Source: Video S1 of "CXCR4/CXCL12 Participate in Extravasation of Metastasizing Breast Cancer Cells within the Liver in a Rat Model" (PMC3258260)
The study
The authors test how CXCL12 affects adhesion and migration of two human breast cancer cell lines, MDA-MB-231 and MDA-MB-468, on different extracellular matrix proteins (type I collagen, fibronectin, laminin) in culture, and also follow tumour cells in rat liver.

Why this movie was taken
It is part of the time-lapse motility assay. MDA-MB-231 cells (no knock-down mentioned, so presumably wild type) were serum-starved overnight, trypsinized, allowed to settle for 20 min on a laminin-coated dish and washed; then serum-free adhesion medium with 25 ng/ml CXCL12 was added. One greyscale transmitted-light panel (phase contrast by appearance); no coloured marker is visible. The paper gives 30 s intervals for 60 min, which fits the 121 frames. No clock is printed. Scale bar 100 µm. A companion movie shows MDA-MB-468 under the same conditions.

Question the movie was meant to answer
What shapes do MDA-MB-231 cells take on laminin with CXCL12 present, what protrusions if any do they make, and do they move over the hour?

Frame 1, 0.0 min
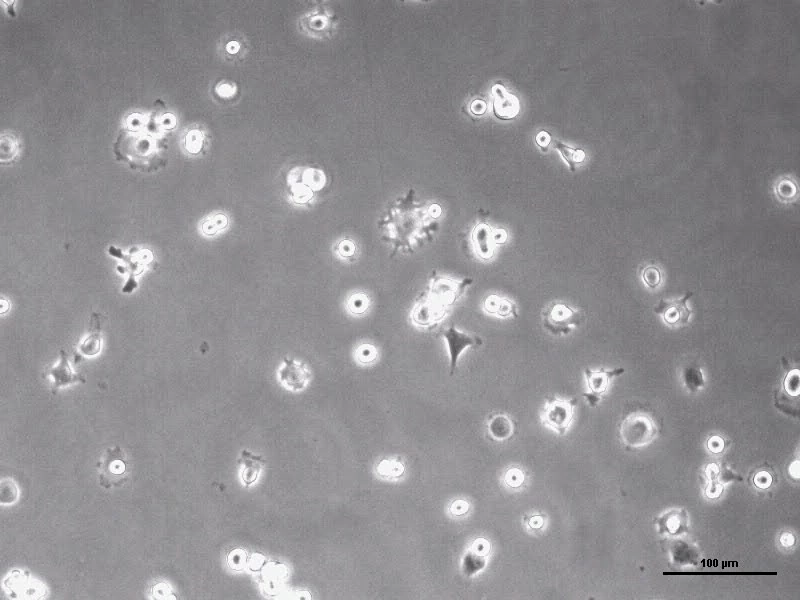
These MDA-MB-231 cells, a mesenchymal-like and invasive human breast cancer line, are rebuilding their adhesions after trypsin rounded them up. In other work, such cells grip laminin mainly through α6β1 and α3β1 integrins, which cluster and link to actin. Rac- and Arp2/3-driven polymerization then pushes out lamellipodia, while Rho and myosin II pull the cell body and rear. CXCL12 binding to the Gi-coupled receptor CXCR4 can feed both arms, through PI3K and Rac and by raising integrin affinity. The chemokine is uniform here, so it could stimulate random motility but gives no direction to follow.

The population is caught at mixed stages of attachment. Many cells are still spheres, tall enough to shine in phase contrast, so they have adhered but barely spread. Others have put a thin, ragged skirt onto the laminin around a bright body, and one roughly 50 µm across bears spiky projections around its whole edge, suggesting spreading without a chosen front. A few are already flat and angular, including a dark three-cornered cell with drawn-out tips, probably under contractile tension between adhesions. Several cells sit in clumps, perhaps from incomplete dissociation. One frame cannot tell advancing edges from retracting ones, nor isolate CXCL12's contribution from laminin's.

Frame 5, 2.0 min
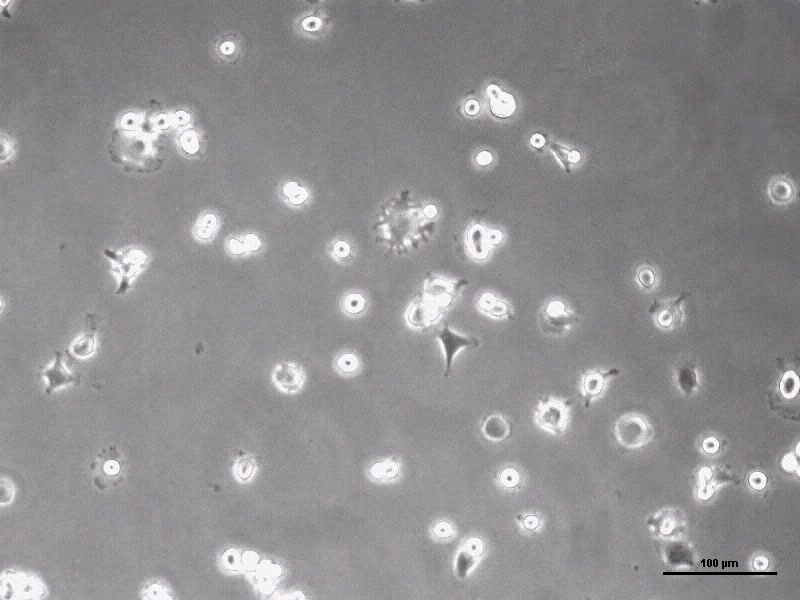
The fastest movements here are probably passive: loosely held round cells are being carried by residual flow in the medium. In the first 30 s, two cells of a clump separate from it and come to rest about 70 µm away, too fast for crawling. Other spheres shift toward the same side by roughly 10-40 µm, and a drifting, out-of-focus cell passes through before another sphere appears further along that line, perhaps the same cell settling. My earlier statement that the spheres had adhered was too broad, since some lack load-bearing integrin contacts.

Cells already spread on laminin stay put, apart from a small shift shared by the whole field. The large spiky cell and the three-cornered cell keep their outlines, consistent with firmer, actin-linked adhesion. Their neighbours show modest edge remodelling: one spiky-edged cell becomes smoother and rounder, and another loses part of its ragged tip, so protrusions are being withdrawn or filled in between. No cell has clearly crawled yet.

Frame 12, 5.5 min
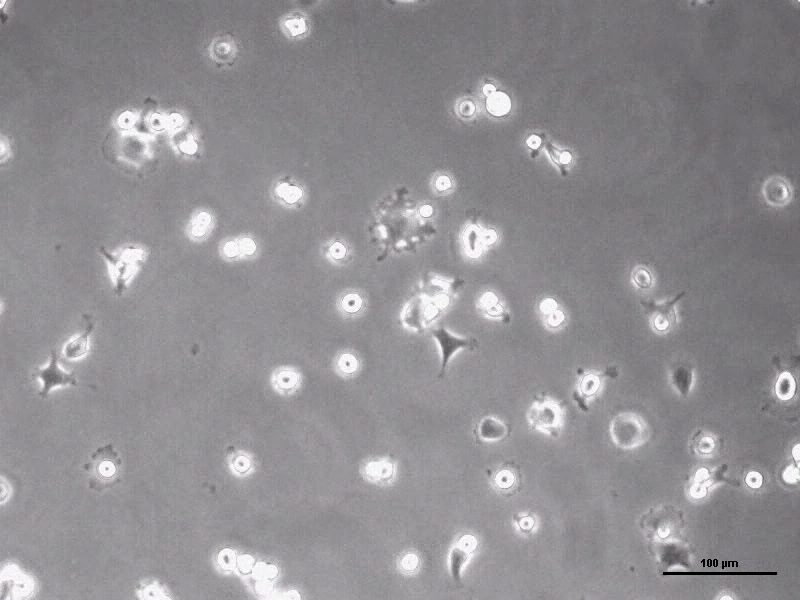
Attachment is now giving way to active spreading in part of the population, but it is not a one-way process. Several round cells dim as they flatten and put thin, scalloped skirts onto the laminin, while a cell near the right side grows short dark feet in several directions, with no single front. The simplest reading is Arp2/3-driven protrusion stabilised by new integrin contacts. The large spiky cell now remodels too, lengthening a projection on one side without shifting its body.

Other cells retreat. One with a ruffled skirt pulls it in between 3 and 4 min, becoming two compact bright lobes, and a rough-surfaced neighbour of the round cells becomes a smooth sphere by about 3 min. Myosin II contraction overcoming weak adhesions probably explains this; the two lobes could be two cells, and division is not shown.

Three unspread spheres glide about 40 µm the same way, which favours continuing passive drift over crawling. Spread cells still show no clear net migration, and without an untreated comparison CXCL12's share remains unknown.

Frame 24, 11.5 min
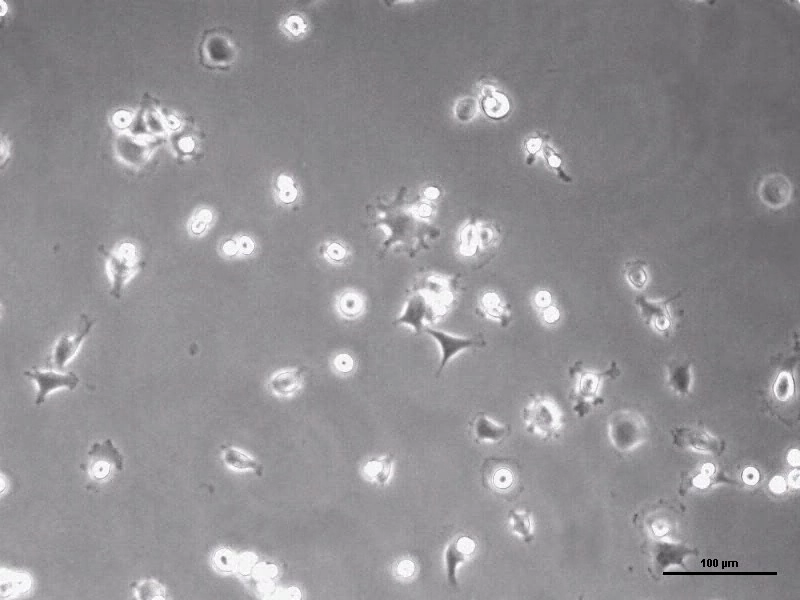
Spreading is now speeding up, and some cells are breaking symmetry. Near the top left, a skirted round cell flattens into a dark disc by about 7.5-8.5 min, then becomes angular. Isotropic Arp2/3-driven spreading followed by tension between a few stronger adhesions would explain that order. Other cells skip the broad disc: a round cell in the lower left becomes a spindle within about 3 min, and a skirted cell near the right edge flattens and lengthens. One formerly all-round skirt is now concentrated on one side of its body, probably an early Rac-rich front opposite a more contractile rear.

Already spread cells keep remodelling. The three-cornered cell stretches its arms, a flat neighbour emerges from the adjoining clump, and the large spiky cell reshapes its projections in place.

The cells elongate in varied directions, as expected with uniform CXCL12. Polarity has not yet produced clear crawling, and many spheres remain unspread, a few still shifting slightly.

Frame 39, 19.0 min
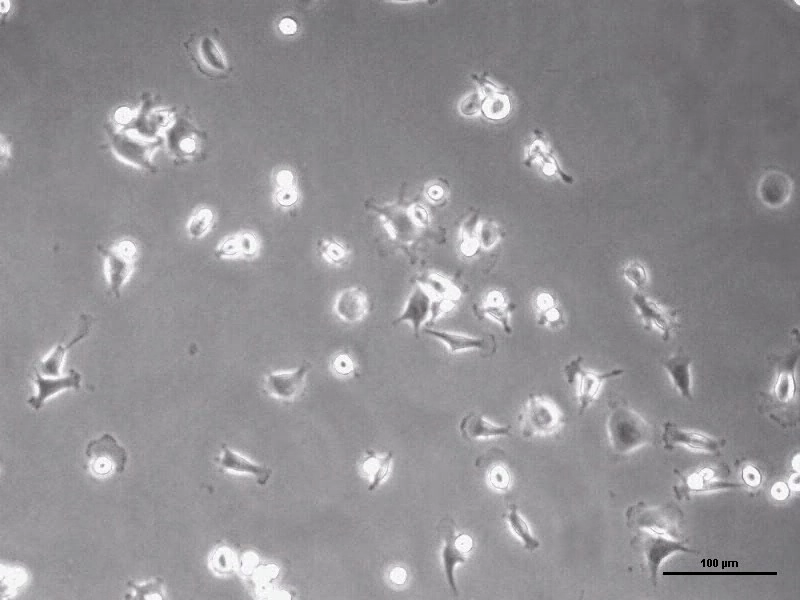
Several cells have now moved from spreading to front-rear polarity. The three-cornered cell shows the steps in order: its right arm broadens into a thin fan by about 15-16.5 min, while the lower arm persists until 18 min and is gone by 19 min, leaving a spindle with a fan at one end. Slow protrusion followed by quick arm loss suggests a Rac/Arp2/3 lamellipodium, then myosin II tension breaking the weaker integrin anchorage. Its opposite tip still holds, so this is reorientation more than crawling.

A cell below and to its right builds a crescent front facing the opposite way, with a tapering tail. These differing directions fit cell-intrinsic polarity under uniform CXCL12.

Recruitment continues: a bright sphere left of the central clump dims steadily into a broad disc, while the top-left cell and a large disc at lower right lose their roundness and elongate. Other spheres remain unspread, perhaps because they engage laminin more slowly.

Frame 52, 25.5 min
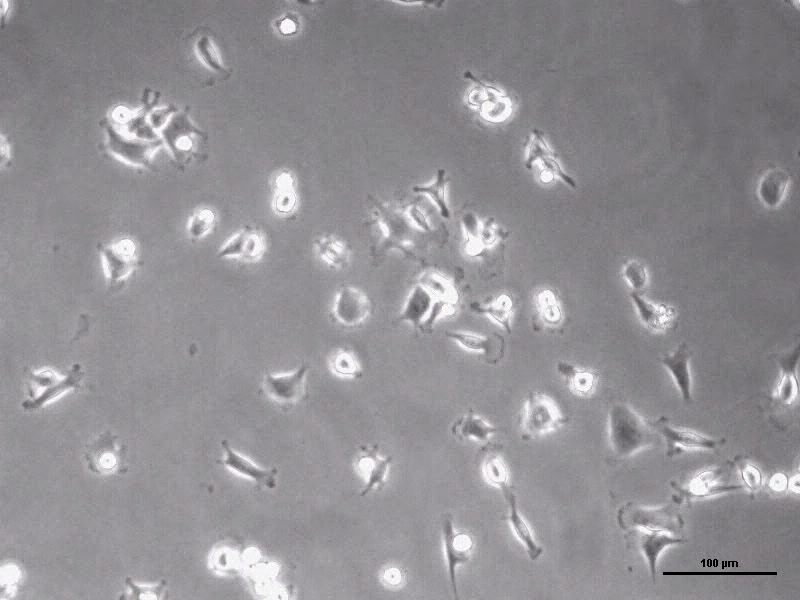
The first convincing crawling step now appears. The former three-cornered cell keeps its fan-shaped front while its long tail stays anchored beside the clump until 24 min, then recoils within the next 30 s. The rear moves roughly 15-20 µm, the front only about 8 µm over the whole interval, so the cell shortens as it shifts. Abrupt release after slow protrusion supports myosin II tension detaching rear integrins, though calpain-driven adhesion turnover could contribute. The crescent-fronted cell also draws in its tail while edging the opposite way, again fitting undirected motility.

Contraction can also undo spreading. A three-armed cell right of centre withdraws its arms and brightens into a compact body with one remaining foot, while a cell near the left edge loses its long arm, leaving a faint patch where the tip was, probably membrane still bound to laminin. At right, one end of an elongated cell rounds up into bright, bleb-like lobes from about 22.5 min, suggesting high cortical tension.

Meanwhile, the sphere beside the large spiky cell flattens by about 22 min and becomes a three-armed cell by 25.5 min, so late spreaders can polarise within minutes.

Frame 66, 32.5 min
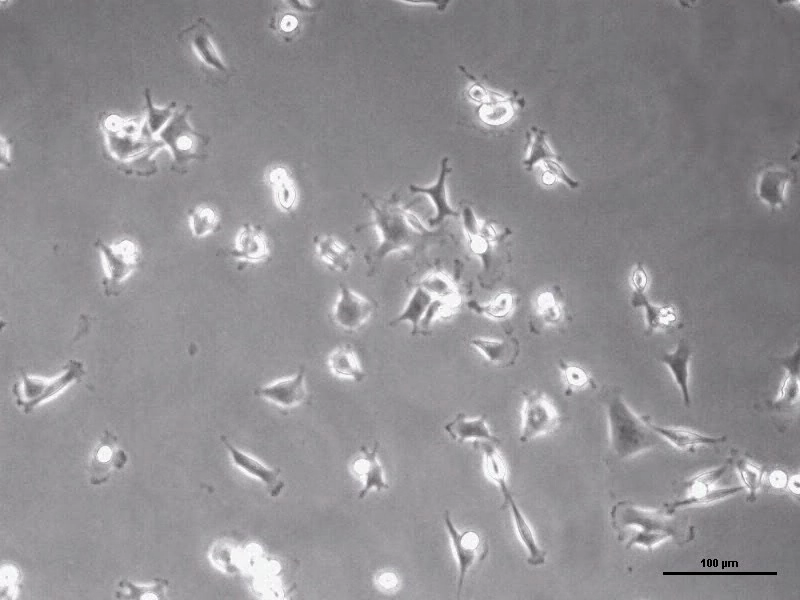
Crawling is continuing as a cycle of protrusion and tail release. The fan-fronted cell below the central clump, the crawler from the last interval, advances its front about 12 µm in 7 min. Its tail does not follow: it is drawn out into a thin thread whose tip stays planted until 31.5 min, then recoils about 20 µm within a minute. Front and rear have now both moved, as expected if Rac/Arp2/3 protrusion loads the rear until myosin II tension frees its integrins.

Elsewhere, adhesion and contraction remain in competition. The left-of-centre disc grows corners from about 28 min, and the right-edge disc later turns angular, again suggesting tension between stronger adhesions. An oval cell at right instead rounds and brightens between 28.5 and 29.5 min while staying tethered to its bleb-covered neighbour, and a lower-right cell pulls in its long arm around 29.5 min. The compact cell right of centre that had withdrawn its arms is putting out short feet again, so contraction is reversible. Most cells are still reshaping in place, with no common direction.

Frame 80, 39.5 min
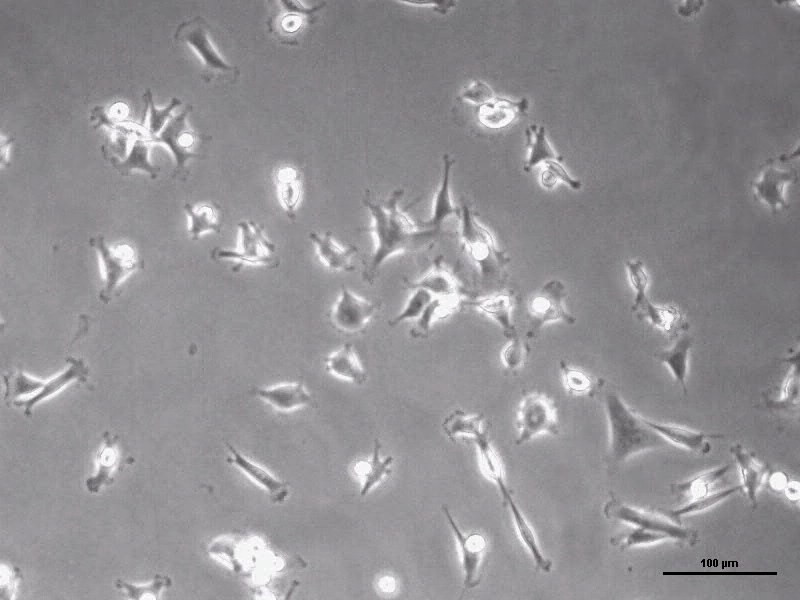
Crawling proves intermittent: the fan-fronted cell keeps drawing in its tail, then shrinks into a rounded, brighter body. Its rear advances about 25 µm but its front less than 10 µm, so contraction outpaces protrusion. The rounding follows contact with a foot extended downward by the cell above, which meets the edge of the fan from about 33.5 min. Contact inhibition, with local Rac loss and rising RhoA/myosin II activity, is possible, but the tail was already shortening before the two cells met.

Tension also reshapes better-anchored cells. The three-armed cell above the central clump loses its left arm between 35 and 36 min, yet its upper tip holds while a broader base forms opposite. Its large spiky neighbour changes from a ragged sheet to a concave-sided star with an arm toward it, as expected if actomyosin pulls between a few strong adhesions. The lower-right disc collapses into parallel strips, perhaps two overlapping cells.

Meanwhile, a skirted cell right of centre spreads a fan and feet, so recruitment continues, again without a shared direction.

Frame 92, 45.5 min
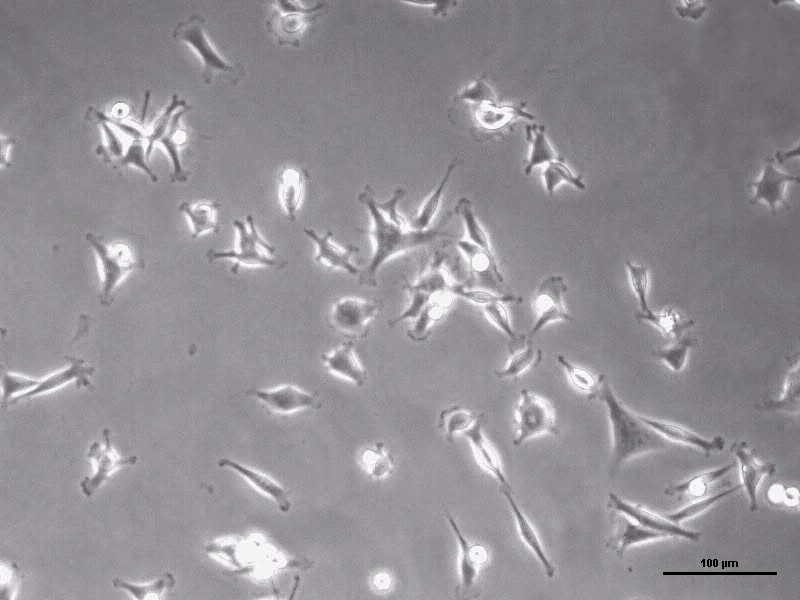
The former crawler is repolarising after its pause. From its rounded state it flattens and, between about 41.5 and 45.5 min, draws out into a spindle with feet at both ends, tilted obliquely away from the cell above, whose thin foot stays against its upper side. A new axis after contact fits contact inhibition of locomotion, but spontaneous Rac-driven re-spreading would look similar, and the cell has barely travelled. The body above resolves meanwhile into two spindles lying at an angle, so what looked like one compact cell was two overlapping ones pulling out in different directions.

Elsewhere, contraction frees weak anchors quickly. The small armed cell beside a bright sphere, below centre, collapses into a compact body between 41.5 and 42.5 min. A dark triangular cell to the right loses its tail in short jumps by 45.5 min, its rear recoiling roughly 20 µm while its front hardly moves, again consistent with myosin II tension exceeding integrin grip. The disc left of the central clump pulls in its upper corner and becomes rounder.

The lower-right strips now diverge, supporting two cells. A round cell at upper right spreads angular feet, so recruitment continues.

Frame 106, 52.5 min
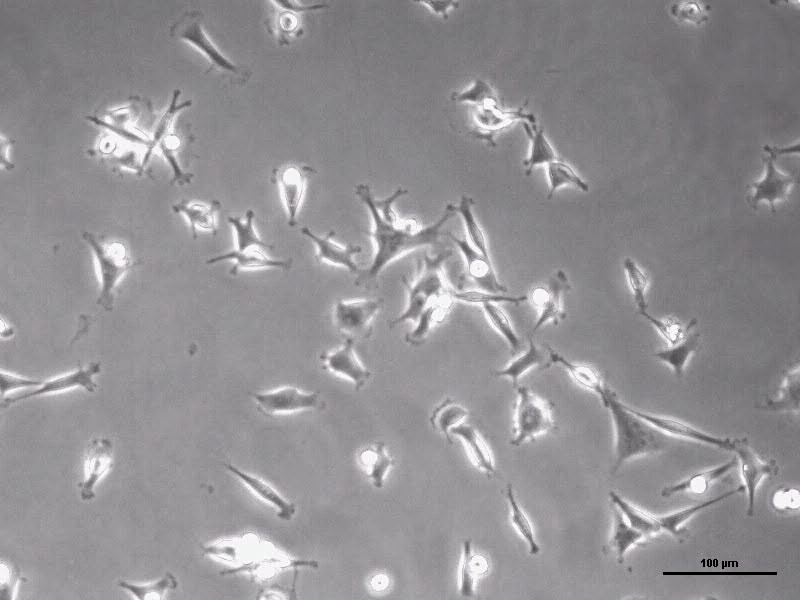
Contraction dominates this interval, and the cells most drawn out lose their weakest anchors. The narrow cell beside the central star holds its long arm until 50 min, then within 30 s has snapped back into a compact bright body against its neighbour, and by 51.5 min the arm is gone, the tip having recoiled roughly 50 µm. Below the clump, an elongated cell drops its tail between 46.5 and 48 min, and the spindle beyond it pulls in its far end by about 20 µm at 48-49 min while its near tip stays put. These quick releases fit myosin II tension exceeding integrin-laminin grip at one end. Each shortens the cell without much net travel.

Protrusion continues too. The disc left of the clump regains corners, and the bright oval cell beside the large triangle extends its foot by less than 10 µm, which together with the crawler's own spreading edge brings the two cells together by about 52 min.

That crawler now has several corners while it still touches the cell above or lies close beside it, which weakens my contact-inhibition reading: contact does not stop it protruding, and the reshaping was perhaps spontaneous.

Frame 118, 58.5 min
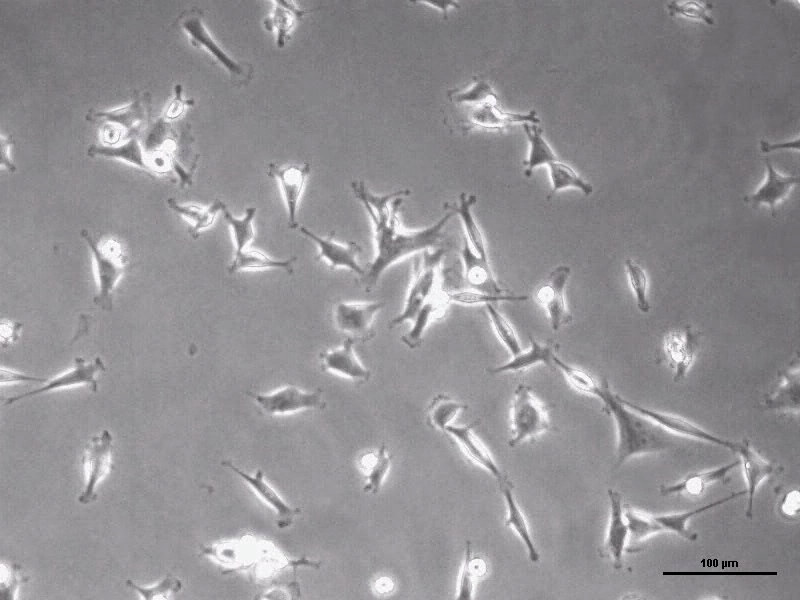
Contraction still sets the pace, with weakly anchored arms releasing within about a minute while new protrusions build more slowly. In the upper-left clump, one cell drops a long arm between 52.5 and 53.5 min and condenses into a bright rounded body. A second keeps its upper tip planted and, after 56.5 min, gathers toward it by 58.5 min, as expected if myosin II tension breaks the weaker anchorage first. At right, two cells are involved: the bright, bleb-covered one loses its thin link to the spindle above by 57 min and shifts about 15 µm over the interval onto the dark triangular cell, which shrinks to little more than a foot. Release of a tether under tension would explain that shift, but the triangular cell could also be pulling.

Elsewhere, an elongated cell below the central clump extends its tip nearly 20 µm to the spindle beyond, and the former crawler now abuts the oval cell's foot. These contacts do not provoke obvious recoil.

By nearly an hour, most cells are angular, spindle-like or multi-armed. Their motility is mainly undirected reshaping with short, intermittent steps, and CXCL12's contribution still cannot be separated from laminin's.

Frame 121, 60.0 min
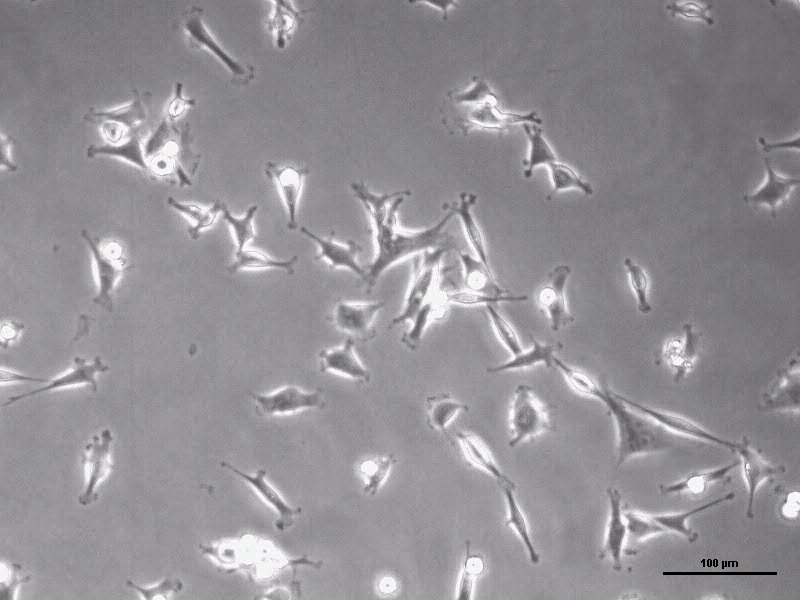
The elongated cell below the central clump is completing a crawling step. Having pushed its lower tip out to the spindle beyond, it now frees its opposite end: the narrow tail stays against the crescent-shaped cell above until 59.5 min, then recoils about 10 µm within 30 s, while the lower tip barely moves. The abrupt release again fits myosin II tension exceeding integrin-laminin grip at the rear, although a weak link to the neighbour may also have given way. At lower right, the long arm that reached another cell likewise lets go between 59.5 and 60 min and shortens by roughly 10 µm.

At right, the bleb-covered cell now lies over what remains of the triangular cell as a cluster of bright lobes, as expected from high cortical tension. A foot and a thin dark strip still reach onto the laminin from under it, though which of the two cells they belong to is unclear.

Most other cells hold their shapes. A few spheres never spread, several of them perched on or against other cells, where they may have little access to laminin. The hour thus ends with attached, mostly polarised cells taking short, uncoordinated steps; CXCL12's own effect needs an untreated comparison.

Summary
MDA-MB-231 cells rebuild adhesion to laminin, then turn spreading into polarity. From 0 to 5.5 min most are bright spheres or ragged-skirted cells, and some loose spheres drift passively. By 11.5 min several have flattened into discs or spindles. By 32.5 min angular, spindle-like and multi-armed cells are common, and by 45.5-60 min they predominate, though a few spheres never spread. The area covered by cells rises by about 40% over the hour, and their outlines become steadily more elongated.

The likely machinery, known from other work and not imaged here, is Rac/Arp2/3 protrusion held by laminin-binding integrins and opposed by Rho/myosin II tension. The movie fits that balance: fronts and feet grow over minutes, whereas weak arms often release within 30 s to a minute. One three-cornered cell made a fan front by 15-16.5 min, lost an arm by 19 min, and recoiled its tail at 24-24.5 min and again, by about 20 µm, at 31.5-32.5 min. It then rounded up, repolarised and travelled little further. Protrusions and steps shared no direction, as expected in uniform CXCL12.

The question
The movie answers this partly. Shape is clear: cells pass from round (0 min) through skirts and discs (11.5 min) to spindles, triangles and multi-armed forms (32.5-60 min), with varied timing. In the companion movie, MDA-MB-468 cells under the same conditions stay mostly round throughout, so this response depends on the cell line. Protrusions are also clear: ragged skirts, spikes, fan-shaped fronts, narrow arms and small feet, plus bleb-like lobes on one cell at right from about 22.5 min. Lamellipodium is inferred from shape, without an actin marker.

Movement is modest. Most cells reshape in place; a few take steps of roughly 10-25 µm. The best crawler's centre shifted about 45-50 µm between 19 and 39.5 min, partly because its long tail was drawn in, and a further step is visible at 59.5-60 min. Early sphere displacement is mainly passive drift. Net speed is not measured across the population, and without untreated laminin, CXCL12's effect cannot be isolated.

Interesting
1. Cells polarise by different routes. Some form a disc before growing corners; others become spindles directly. This could reflect different integrin levels, contractility or recovery from trypsin. I am confident of the routes, unsure of the cause. Imaging live actin and myosin, sorting by α6 integrin and mild ROCK inhibition would test it.

2. Cells often tolerate contact. The crawler protrudes while its neighbour's foot touches it or lies close beside it, and by 60 min several cells at right and around the central star touch tip to tip or side by side, mostly without obvious recoil. This could mean weak contact inhibition, or simply crowding between spreading cells. My confidence is moderate for tolerance, low for mechanism. Collision tracking at several densities, with Rac/RhoA sensors, would help.

3. A withdrawn arm near the left edge leaves a faint patch, still there from about 21.5 to 60 min. It may be membrane and integrin torn from the cell. Persistence is clear; identity is a guess. Membrane dye and integrin staining, with calpain or myosin II inhibition, would test it.

